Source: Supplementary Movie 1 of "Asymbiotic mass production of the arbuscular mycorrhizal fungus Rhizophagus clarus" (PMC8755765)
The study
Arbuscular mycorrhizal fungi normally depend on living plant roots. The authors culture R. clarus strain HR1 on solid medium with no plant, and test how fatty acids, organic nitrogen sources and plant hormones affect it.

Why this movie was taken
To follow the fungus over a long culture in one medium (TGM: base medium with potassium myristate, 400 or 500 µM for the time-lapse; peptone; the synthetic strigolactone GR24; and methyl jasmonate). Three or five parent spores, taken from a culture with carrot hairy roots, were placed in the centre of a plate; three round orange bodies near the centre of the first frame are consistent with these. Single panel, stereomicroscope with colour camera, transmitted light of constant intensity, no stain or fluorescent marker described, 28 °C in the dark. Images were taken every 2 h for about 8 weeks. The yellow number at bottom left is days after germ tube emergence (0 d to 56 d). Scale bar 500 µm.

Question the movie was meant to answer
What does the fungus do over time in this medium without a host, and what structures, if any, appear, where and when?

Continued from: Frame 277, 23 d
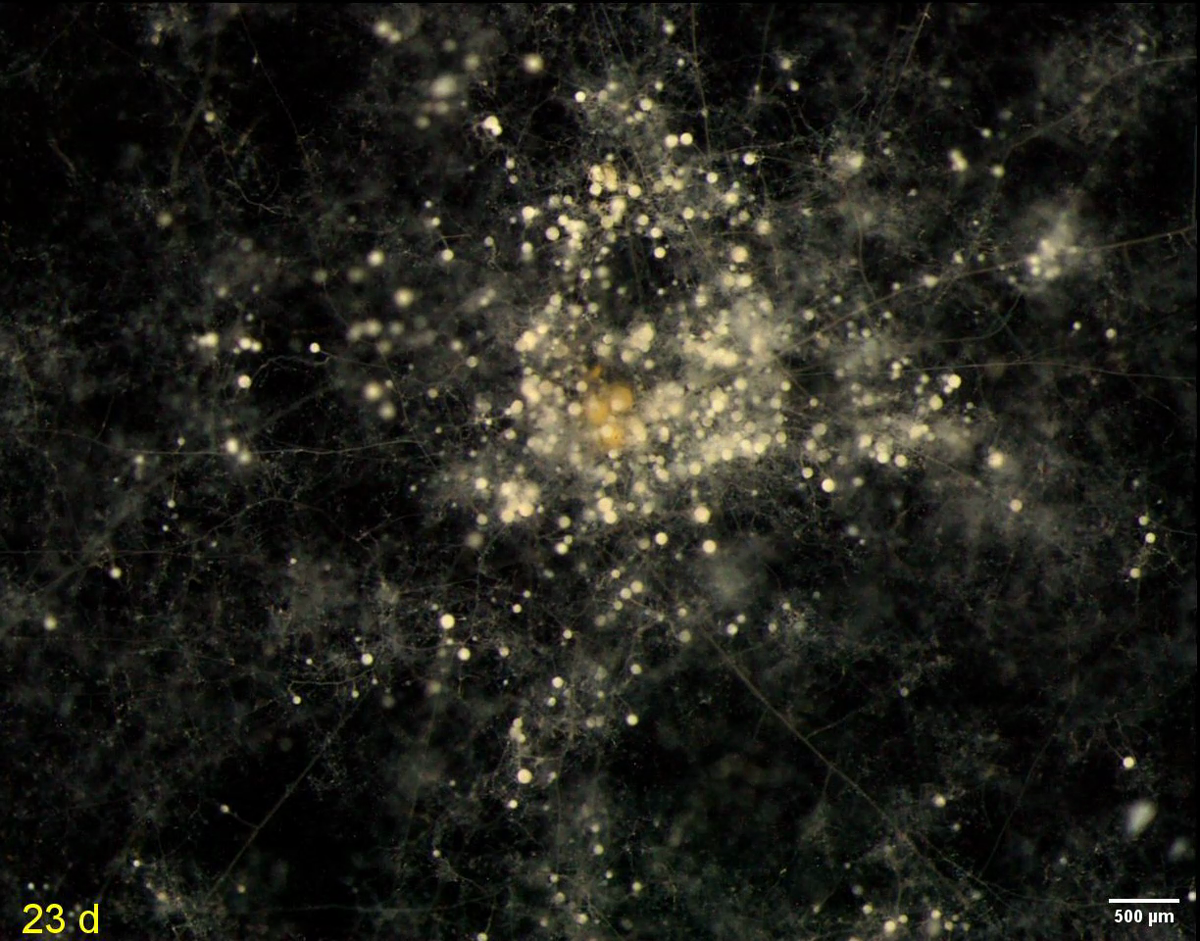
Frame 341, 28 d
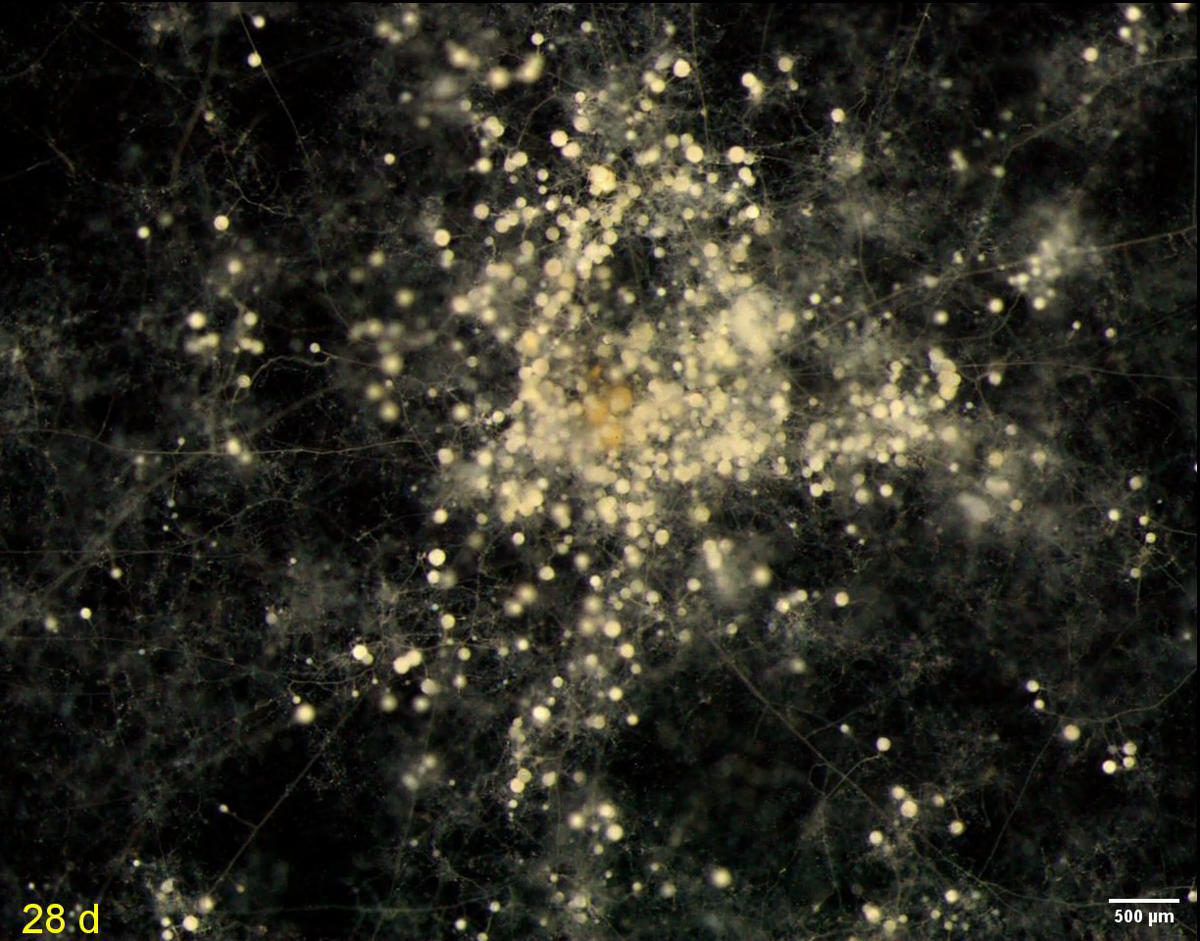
The fungus keeps its growth directed into probable spores, and the supply feeding them has not run out. Bodies multiply over the five days, the rate still edging upward, and many reach about 100-120 µm. They first fill the gap between the parents and the clump beyond them, then form a near-continuous crowd. New ones also swell along distant, already established hyphae, while the runner framework barely changes. This fits an older network exporting lipid and nuclei to many sinks.

Filling is uneven. A few outlying bodies stay near 65-80 µm while others appear and enlarge elsewhere, and several small ones brighten and then fade almost completely within about two days, with no yellowing. So sinks stop at their own times: some probably finish, while others abort or give their contents back.

A large loose particle amid outer hyphae shrinks and fades away, mostly between days 25 and 28, suggesting that solid nutrient was still dissolving after the haze cleared, if it was medium.

The crowded bodies look slightly more pigmented, possibly from wall thickening, although overlap could contribute. They remain paler than the parents, whose pigment persists behind them, so maturity is still unproven.

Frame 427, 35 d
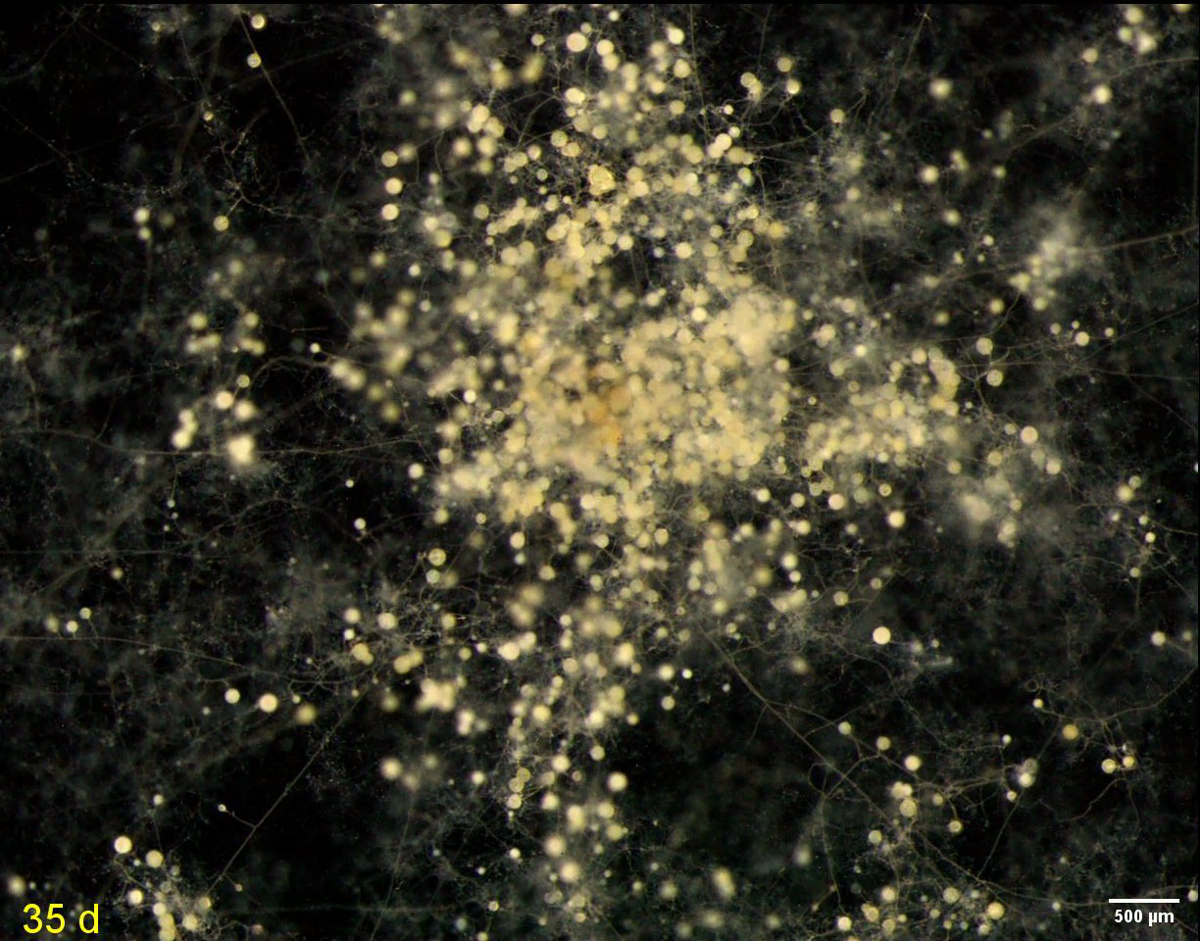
Probable spores now follow visibly different fates: many mature, while a few empty or burst. Several isolated bodies that were pale on day 28 keep roughly the same size but become yellower and duller by day 35, some with a clearer rim, while new pale ones swell nearby under the same light. Filling therefore probably ends first, and wall layers and pigment build up afterward. A pair at the colony's outer edge appears one after the other, the first by about day 32, so the shared cytoplasm still supplies new sinks.

On outer hyphae, two full-sized bodies lose their bright contents between about days 30 and 35. In one, the contents shrink toward one side over several days, leaving a thin empty shell; the other empties mostly within about a day. The mycelium may be withdrawing cytoplasm and lipid through the stalk, though death is possible.

A third body nearby grows from about 80 to 130 µm in 16 h, then ruptures within 4 h near day 31. It spills a cloud that fades over days, probably because inflow outran a wall still too thin.

The crowd thickens and veils the parents, while runners barely change. Germination remains untested.

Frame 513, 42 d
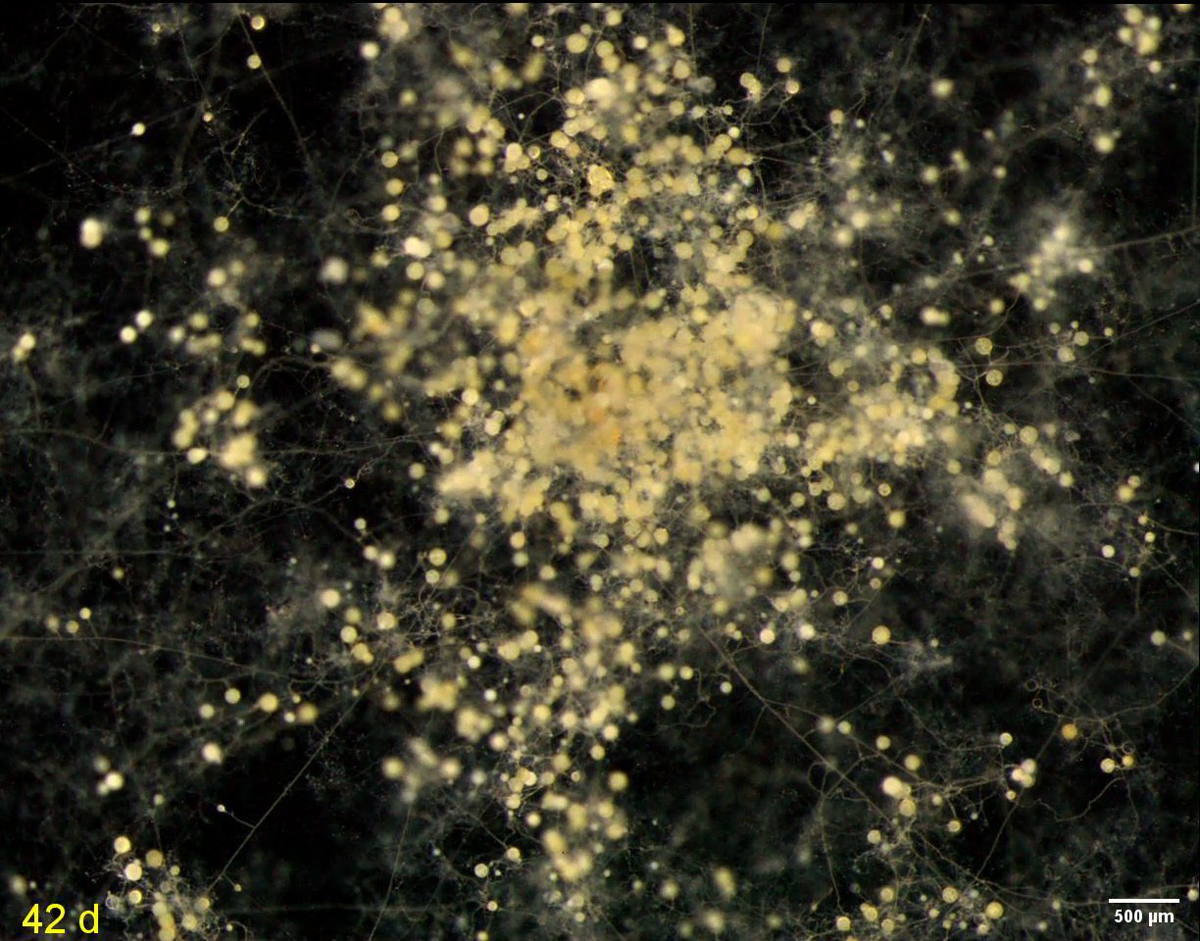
The mycelium is still loading new probable spores at six weeks, while older ones keep maturing and a few fail. Supply can still be fast: at the colony's sparse flank, a neighbouring pair grows from specks near day 41 to bright bodies about 80-100 µm wide by day 42. Doubling in width means roughly eight times the volume, so the shared cytoplasm probably still carries lipid and nuclei to them in bulk.

One isolated body below the crowd stays in place at similar size but turns from near-white to yellow with a clearer rim. This supports filling first, then wall building and pigmentation. Across the crowd, yellowing is now general, though the veiled parents remain more orange.

A body beside the crowd swells until about day 39, then abruptly spreads within 4 h into a broad pale mass that turns grey and never yellows. It probably ruptured while its wall was still weak, spilling its contents. On an outer hypha, a small, long-filled body instead shrinks its contents to one side and is a hollow ring by day 42, so slow emptying is a second kind of failure, or reclamation. The main runners barely change, but fine, winding hyphae become clearer among the outer bodies, suggesting limited local growth. Viability remains untested.

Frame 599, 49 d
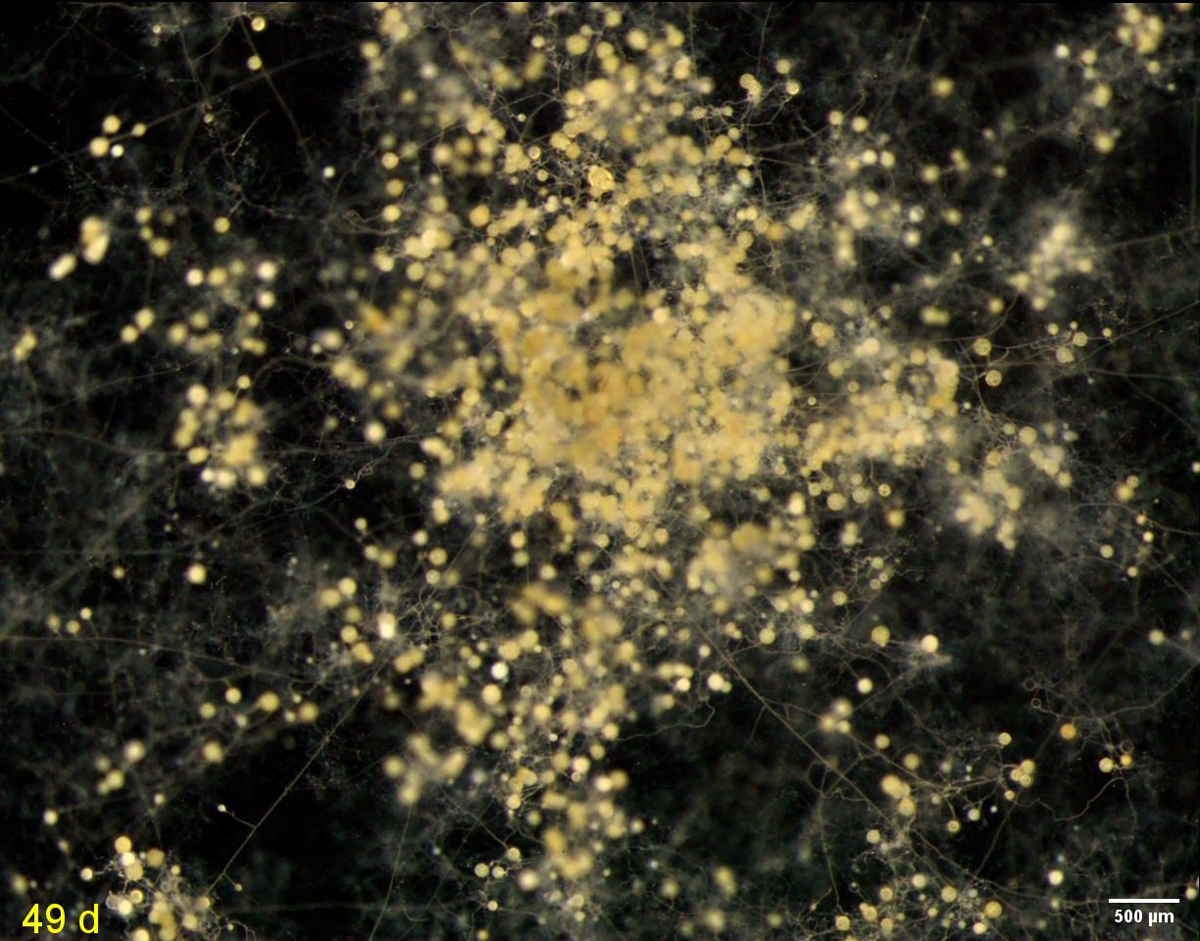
The fungus still runs both phases of probable spore production at seven weeks, and this interval gives a rough timing for the second. On the sparse flank, the pair that swelled by day 42 stays in place at similar size but turns from near-white to yellow by day 49. Filling thus takes about one to two days, while wall building and pigmentation probably take several. With roots, spores of the related Glomus irregulare took 30 to 60 days to reach mature size [PMC3060866], so swelling here looks quick.

New sinks often form beside old ones. Near a single yellow body, two more swell from about day 43 to roughly 100-120 µm and yellow in turn, and a small pale one follows near day 48. They probably share a branched supply hypha.

A second body beside the crowd, still swelling on day 42, has spread into a wide, ragged patch that dims to grey by about day 43 and stays so. It resembles the earlier burst body, so it probably ruptured, though it lies out of focus. The crowd deepens in colour until the parents can hardly be told apart, so their reserves can no longer be judged. Runners barely change.

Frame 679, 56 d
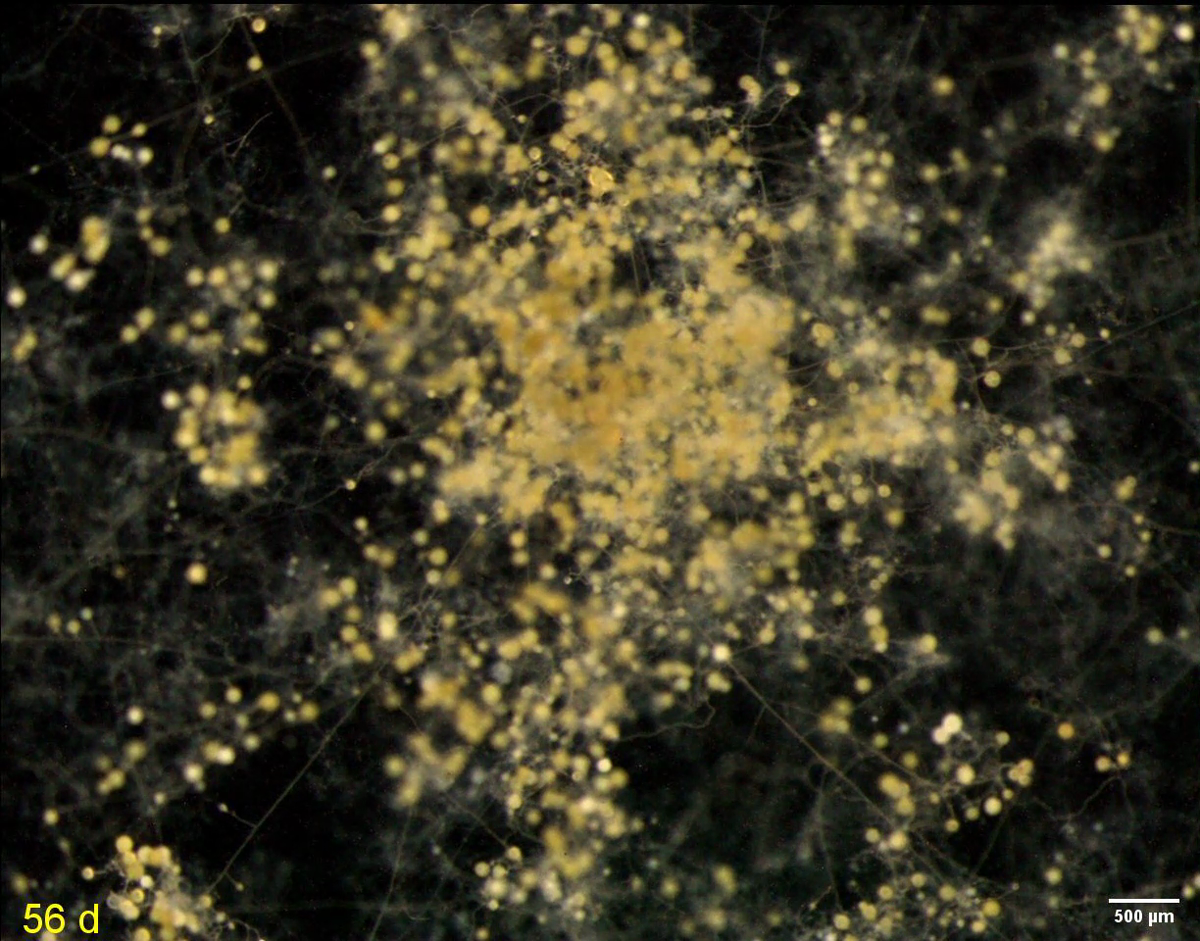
The fungus still starts and fills some probable spores at eight weeks, but new starts become much rarer. The rate of clearly new bodies falls to less than half over the final three days, more than the slightly softer focus can explain. Nutrient, space or both are probably running short, although the mycelium is not inactive. Among outer hyphae, a speck swells into a bright body over 100 µm wide between days 53 and 54, and a second fills against it by day 56. Sequential filling at one spot suggests a shared supply hypha serves its sinks in turn. Another body, present by day 52, yellows by day 56, supporting several days for wall building.

Failure also recurs. At the turn of day 50, a freshly filled body about 120 µm wide, just beside the crowd, ruptures within 4 h into a wider, granular mass that turns grey within a day and never yellows, while adjacent bodies stay intact. Its wall probably failed under rapid inflow.

The runners persist. From three parents, the colony has produced many hundreds of probable daughter spores without a root. Their bulk points to sustained uptake from this medium, but this movie cannot separate the roles of myristate, peptone and hormones, or show that the spores germinate.

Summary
The fungus is one shared cytoplasm in which absorptive hyphae probably supply swelling spores. At 0 d, three parent spores about 200 µm wide bore only stalks. Hyphae visibly lengthened by day 2. From day 3, growth divided between long runners, which explore and probably transport, and densely branched tufts, which probably absorb nutrients. Round bodies, probably daughter spores, appeared from late on day 4; some of the first faded within days.

Branching filled the ground along the runners by day 18, and the hazy gel cleared with it, fully by about day 22. The bodies rose from about 25 at day 8 to 160 at day 15, 260 at day 18 and many hundreds by day 35, while the runner framework barely changed. Many reached 100-120 µm.

By day 35, older bodies were yellowing, probably through wall building and pigmentation, while new ones still filled and a few emptied or burst. New starts were fastest around days 27-32 and became rare after about day 53. The bulk of new bodies points to uptake from the medium, because parental reserves alone are an unlikely source.

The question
Without a host, the fungus germinates, builds a branched mycelium and produces many hundreds of probable daughter spores. They appear from late on day 4 in branched mycelium near the parents, by day 8 also beyond the dense mesh, then as a central crowd with outlying clusters by day 35. A few new ones still form by day 56.

The movie answers what, where and when clearly: 8 d shows runners, tufts and early bodies, 18 d spread and multiplication, 35 d yellowing, emptying and bursting, 56 d crowding and slowing. Spore identity and maturity are only partly supported. Germination, infectivity and the separate roles of myristate, peptone, GR24 and methyl jasmonate are not answered, as no control is shown.

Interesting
First, gel clearing follows dense branching, hardly bare runners, and by day 18 reaches sparsely branched ground. Tufts may draw down dissolved myristate until its precipitate dissolves. The link to branching is firm, the chemistry a guess. Test by measuring myristate across the front and tracing labelled myristate into hyphae and spores.

Second, many outlying bodies fill within about one to two days, then yellow over several days, and neighbours can fill in turn. Bulk flow may serve sinks successively before walls mature. Timing is fairly sure for isolated bodies, mechanism is not. Test by imaging lipid and nuclear flow, severing supply hyphae, and sectioning walls at known ages.

Third, not every daughter survives. Some small ones fade within days, some full-sized ones slowly empty to hollow shells, and at least three, probably four, burst abruptly while swelling, near days 31, 39, 42 and 50. Emptying may reclaim lipid; bursting may mean inflow outran wall building. The events are clear, the causes guesses. Test by tracking labelled lipid out of emptying spores, staining walls and viability, and varying the osmotic strength of the medium.

